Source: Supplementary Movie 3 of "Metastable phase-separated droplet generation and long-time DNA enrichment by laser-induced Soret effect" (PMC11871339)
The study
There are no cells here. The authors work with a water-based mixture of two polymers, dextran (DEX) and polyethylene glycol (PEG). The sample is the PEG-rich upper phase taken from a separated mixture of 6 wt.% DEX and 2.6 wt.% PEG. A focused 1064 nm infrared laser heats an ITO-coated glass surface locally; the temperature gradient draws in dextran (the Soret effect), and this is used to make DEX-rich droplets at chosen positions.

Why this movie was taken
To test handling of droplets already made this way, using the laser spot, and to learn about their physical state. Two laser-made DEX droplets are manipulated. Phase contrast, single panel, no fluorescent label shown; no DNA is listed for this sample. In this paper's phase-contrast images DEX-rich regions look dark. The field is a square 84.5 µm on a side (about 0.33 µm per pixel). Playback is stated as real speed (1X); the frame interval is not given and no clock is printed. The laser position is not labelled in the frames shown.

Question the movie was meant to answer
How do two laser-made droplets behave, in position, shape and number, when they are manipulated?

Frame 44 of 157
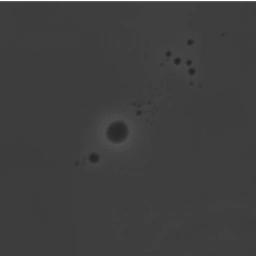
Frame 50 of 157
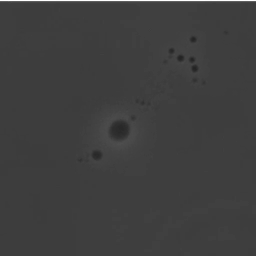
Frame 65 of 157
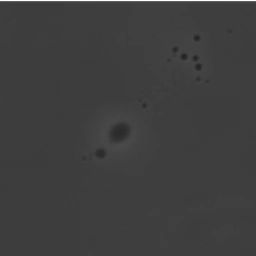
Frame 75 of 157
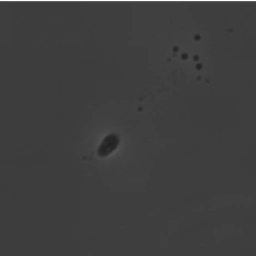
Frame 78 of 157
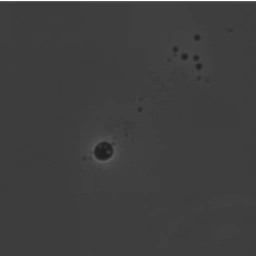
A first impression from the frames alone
Short-lived pale inclusions open inside the merged droplet and clear completely. Frames: the fused ellipse is mottled at 75, distinct pale round inclusions are present at 78, and the interior is uniform again by 82. The large droplet shows none before contact. Inference: they are PEG-rich pockets. Either cooling carried the heated, diluted DEX phase back into the two-phase region, or outer fluid was trapped as the neck closed. Fusion and the inferred laser cut coincide, so this movie cannot separate the two. Earlier notes report the same change in a switch-off movie without fusion, which favours cooling. The outer fluid grows dark specks at the same time, so both phases may demix at once in mirror image. Rapid clearing implies a mobile interior.

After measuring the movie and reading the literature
Pale pockets open in droplets when heating stops
Just after two dextran droplets merge, as the heating laser apparently goes off, pale pockets open inside the merged droplet and vanish within about seven frames; one never-merged droplet in another movie also fills with pockets after its laser stops, so merging is not required.

The cause is not directly tested: no PEG label, no marked laser-off frame, and no fusion with the laser held on. The event itself is clear. In the one fusion filmed, the merged dextran droplet becomes mottled at frame 75, holds three or four pale pockets at 76-78, and is uniform from 82. With smooth shading removed, interior variation is at most 1.7 before contact, peaks at 5.9 at frame 78, and is at most 1.6 from 82 to the end. The same droplet, sharp and unheated at frames 1-32, shows nothing, so contrast or focus alone does not explain it. No duplicated frames were found.

The first reader could not separate fusion from laser cut-off. Movie 1 does: one droplet, no partner. Its interior is smooth in 154 of 154 sampled laser-on frames and pocketed in 31 of 31 sampled frames after the switch. Dark specks appear outside within the same few frames. Fusion is therefore not required, though trapped outer fluid could still contribute in Movie 3. There, darkening and sharpening begin at 73, like Movie 1's switch-off, and the brightest pocket keeps brightening after the neck is gone.

The best reading is internal demixing when heating ends: PEG-rich pockets inside, dextran-rich specks outside. Brightness suggests, but does not prove, PEG.

Several results do not fit neatly. Movie 1's pockets persist to its last frame, so rapid clearing is seen in one droplet only. Fig. 2a at "0 min" shows satellites but no distinct pockets. Fig. 1d's dextran fluorescence shows no clear hole. The authors state that the phase boundary does not move with temperature and show clear bulk fluid from 288 to 363 K. The reader's "cooling into the two-phase region" is thus disputed. Relaxation of a Soret-held composition is an alternative. Droplet contrast does fall on uniform heating, but the authors attribute this to refractive index. Clearing near the rim suits expulsion and a mobile interior, but dissolution is not excluded.

The paper describes the outer satellites, not the inner pockets. One pocket is visible in Fig. 1d at 10 s and many in Movie 1. The nearest opened work, on cooled RNA/PEG condensates, describes dilute droplets forming inside and merging outwards; quenched SF6 demixes in both phases at once. What is left as new is the setting: laser-made dextran/PEG droplets, two droplets in two movies. It is an ordinary effect, useful mainly as a reason to image labelled PEG through laser-off.

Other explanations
1. Outer fluid trapped at neck closure (about 12% as main cause in Movie 3). For: the timing coincides with fusion, and only Movie 3's pockets clear. Against: Movie 1 forms pockets without fusion; Movie 3's brightest spot brightens after the neck has gone. A mixed origin is not excluded.
2. Specks above or below the droplet, or lensing (about 5%). For: phase contrast is a projection. Against: specks outside are dark while these are pale; sharp frames 1-32 and 82-157 show none.
3. Vapour or gas bubbles (about 2%). Against: about +10 K heating, appearance after heating, grey level equal to outer fluid.
4. Compression or display artefact (about 1%). Against: smooth rise and fall over seven frames, repeat in another file.
Clearing: last spots lie near the rim, so expulsion fits, but dissolution or leaving the focal plane is equally untested.

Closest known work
Nearest: PMC9908939 (opened). Poly-rA/PEG condensates form dilute-phase droplets inside on fast cooling, more in larger condensates, and these merge with each other and with the outside. Same: inner pockets after a fast change. Different: RNA condensates, bulk cooling. Left as new here: only the setting, a laser-made dextran/PEG droplet after local heating.
PMC6152101 (opened): quenching already separated SF6 gives drops in vapour and bubbles in liquid at once. Same: both phases demix together. Different: pure near-critical fluid in microgravity.
PMC4390863 (opened by passages): laser-tweezer fusion of dextran/PEG droplets; returned passages mention no inner pockets.
PMC10275875 (abstract only): vacuoles in DNA droplets that burst at the rim; enzyme-driven.
PMC11871339 (source, opened): outer satellites described; inner pockets visible but not described.

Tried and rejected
Fusion as a required cause: rejected by Movie 1. Bright-pixel count in Movie 1: gives false positives before laser-off (up to 152 pixels, smooth pale centre), so replaced by the shading-corrected SD, which separates on from off without overlap. Outer speck count before frame 76: droplet edge enters the patch. Movie 5 as a control: outer specks return after each inferred laser-off, but interiors are unresolved. Movie 2: droplets are dots at 676 um field. Size rule (more pockets in bigger droplets): only two droplets, differing also in DNA and laser history, so not claimed. Seconds per frame: no clock.

